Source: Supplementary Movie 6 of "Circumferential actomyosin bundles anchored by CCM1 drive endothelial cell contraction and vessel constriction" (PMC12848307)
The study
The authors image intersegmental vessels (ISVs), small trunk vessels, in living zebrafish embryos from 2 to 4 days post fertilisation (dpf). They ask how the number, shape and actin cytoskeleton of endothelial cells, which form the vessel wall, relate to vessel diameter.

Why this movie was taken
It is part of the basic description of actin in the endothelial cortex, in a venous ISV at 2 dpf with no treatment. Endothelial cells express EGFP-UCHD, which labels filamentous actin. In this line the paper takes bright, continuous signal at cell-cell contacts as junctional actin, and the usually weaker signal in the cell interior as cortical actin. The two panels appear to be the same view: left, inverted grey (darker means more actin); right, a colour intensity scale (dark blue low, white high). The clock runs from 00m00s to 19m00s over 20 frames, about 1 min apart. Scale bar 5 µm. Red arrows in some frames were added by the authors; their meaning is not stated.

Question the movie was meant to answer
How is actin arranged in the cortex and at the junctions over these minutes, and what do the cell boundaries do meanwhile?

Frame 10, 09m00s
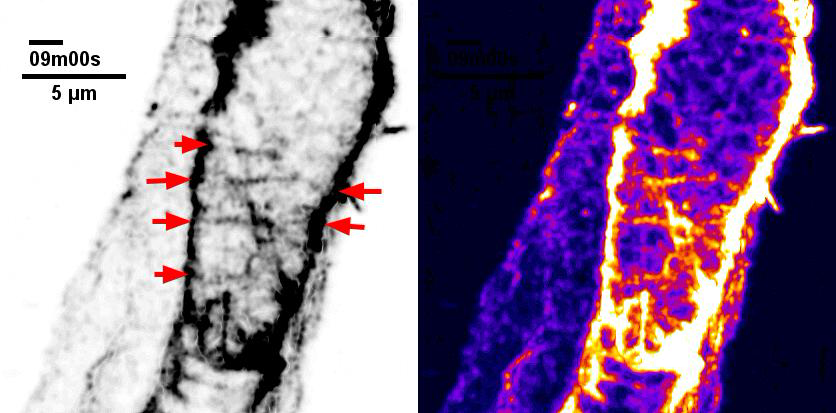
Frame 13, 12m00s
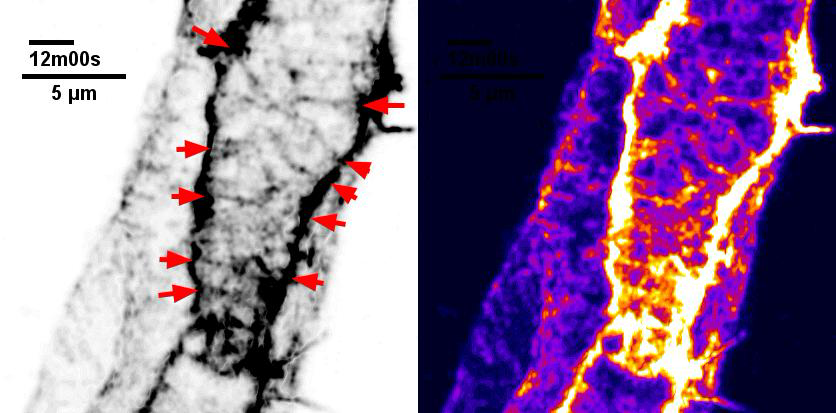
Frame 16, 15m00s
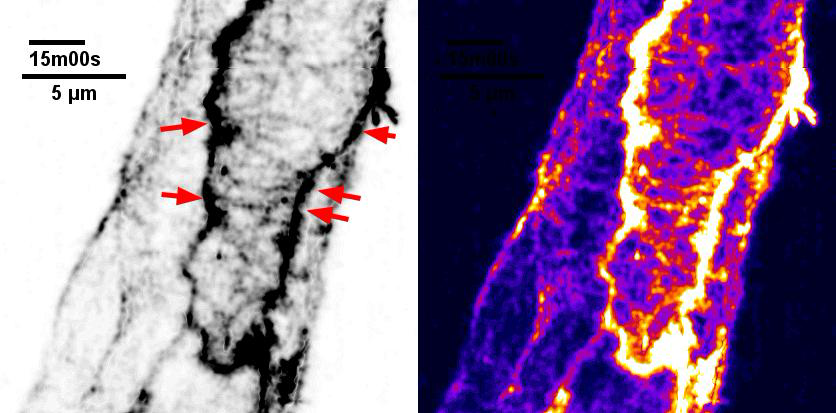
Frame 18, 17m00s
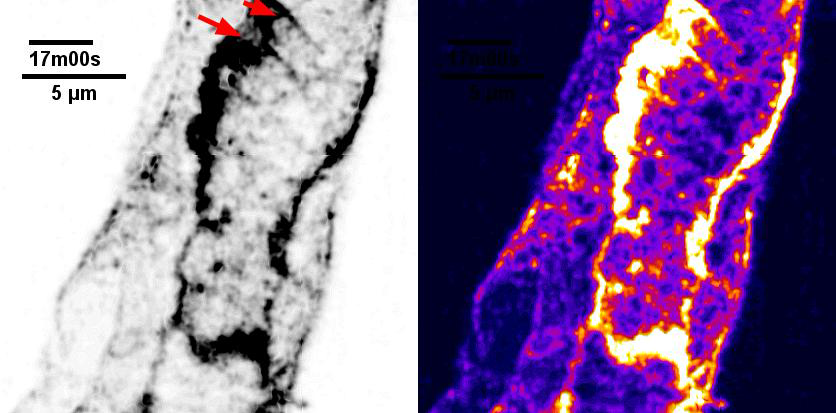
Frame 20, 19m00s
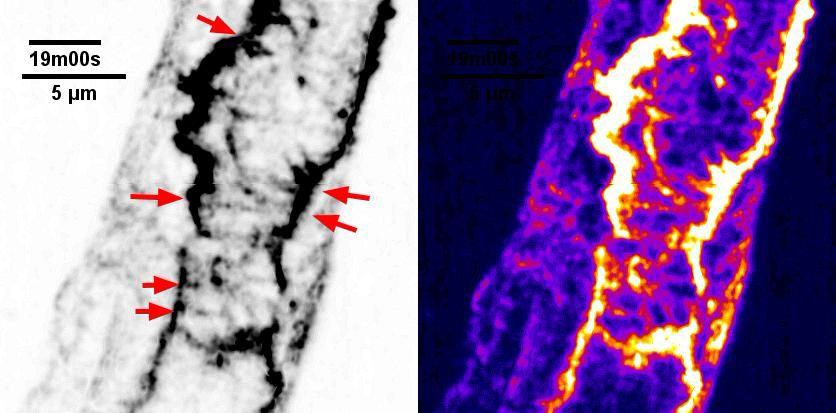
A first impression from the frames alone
Cortical and junctional actin seem to trade off, with a pale cortex beside the large sheet. Seen: cortical actin is high around 09-15m, while much of the lower side junction is a thin line. It falls at 16-17m as the upper part of that junction broadens. At 18m (frame 19), when the sheet is largest, the cortex in front of it is notably smooth and pale; the cortex beside the 07m sheet (frame 8) is also pale. Established: in other cells, actin networks nucleated by different factors can compete for a shared monomer pool. Inference: junctional protrusions and the cortical network may compete for actin locally, or a signal may switch nucleation from one to the other. The junction saturates, so only its area is readable, and the upper cell is generally paler, which weakens the local-depletion reading.

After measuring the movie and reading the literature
Junction actin sheets do not clearly drain cortex
In one zebrafish vessel cell filmed for 19 minutes, the actin mesh fades once as actin sheets spread at one cell border, but 7 of the 19 other frames are as pale beside that border with no large sheet there, so local competition for actin is not supported.

The reader proposed that cortical and junctional actin trade off in a venous endothelial cell: a rich cortex with thin junctions at 9-15 min, then a pale cortex beside a large junctional sheet at 18 min. The decisive tests (inhibitors, raw unsaturated stacks, many cells) cannot be run here. This is one cell and one late episode.

The timing is seen. After recovering intensity and tracing both borders, cell-wide cortex rises from 49 to 83 at frame 14 and falls to 54 at frame 19, while saturated left-junction area more than doubles between frames 15 and 19. In the far half of the cell, frame 19 is the palest and smoothest of 20 frames in rows 90-150, though third and fifth palest in two other windows.

The local claim fails the reader's own refutation test. Beside the same junction, 7 of 19 other frames are as pale or paler, with a junction 8-19 px wide instead of 46. Higher up, where the junction is also broad, cortex reaches that band's maximum. Same-row width and cortex are significantly related in 0 of 4 bands, though an effect much below 1 SD could be missed.

Evidence for some inverse relation remains. Detrended whole-cell rho is -0.68 (p 0.10), but frames 1-16 show none, the opposite border shrinks with the cortex, and both borders summed give 0.01. In Movie 7, 1 of 6 band-by-side comparisons is negative at p 0.03, uncorrected, with an unreliable late trace.

My preferred account is an ending cortical contraction plus separate sheets resembling published junction-based lamellipodia (by appearance). It fits the lowest band, where cortex peaks at minimal width and fades as the cell widens, beside a junction that stays thin; the paper describes such bundle cycles. It fits poorly elsewhere: in two upper bands cortex fades while the cell keeps narrowing or stays constant, and width-cortex correlations reach p 0.05 in 1 of 4 bands. An optical contribution is also open, since a strip to the right dims over the same minutes while the left neighbour does not, and projections merge both surfaces.

Fig. 4d shows bundle-rich 13 min and sheet-bearing 19 min without discussing the sheet. Monomer competition is untested; in mast cells similar antagonism was attributed to shared Cdc42. What survives is one coincidence of cortical fading and sheet growth. I score it low.

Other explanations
1. Local monomer competition: about 0.05. For: far-half cortex at frame 19; Movie 7 middle band, p 0.03. Against: 7 of 19 frames as pale without a large sheet, strong cortex beside the top sheet, 0 of 4 bands significant, summed borders unrelated to cortex. Saturation hides total F-actin.
2. Cell-wide nucleation switch or Rac/Rho alternation: about 0.2. For: detrended whole-cell rho -0.68, -0.72 with cortex one minute earlier; the effect is as strong at a distance. Against: one episode, p 0.05-0.16, absent in frames 1-16, right border opposite; no marker.
3. Optical or display effect (depth, projection, deconvolution, clipping): about 0.2. For: right-hand strip dims over the same minutes; background slightly raised in frames 19-20 (1.2-1.8 grey levels); maximum projection of deconvolved half-vessel stacks, both surfaces merged. Against: left neighbour does not dim and left junction brightens.
These overlap; none is shown.

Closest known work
Nearest: PMC6119192 (opened in passages): junction-based lamellipodia with EGFP-UCHD, including 2 dpf dorsal aorta, median duration 6 min. Same kind of sheet; in passages read, no comparison with cortical actin. Left as new: only the order of cortical fading and sheet growth, seen once.
PMC12848307 (source, opened): same movie, cortical bundles and constriction; no junction-cortex time series found.
PMC11564304 (opened in passages): oscillatory junctional constriction needing Heg1/Krit1 in the DLAV; about junctional myosin.
PMC5738342 (opened in passages): JAIL linked to local loss of junctional tension, stress fibres at the leading end; HUVEC and retina.
PMC11378572 (opened in passages): Arp2/3-formin antagonism in mast cells, attributed to shared active Cdc42, not monomers.

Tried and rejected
First border trace jumped to the sheet in frames 18-19 and wandered in frame 14; redone with constraints. Thresholds 150/190/220 and removal of frame 19 leave detrended whole-cell rho between -0.52 and -0.71; frames 1-16 show none. Adjacent-strip texture rises with sheet width in 3 of 4 bands, partly from sheet fringes, so a far-half window was added after seeing the result. Many windows, p values uncorrected. I first stated that no neighbour dimmed and that Movie 7 gave only opposite signs; both were too strong: the right-hand strip dims and one Movie 7 band is negative at p 0.03. The contraction-relaxation account was lowered from 0.75 to 0.5 because late widening is clear in only 1 of 4 bands.

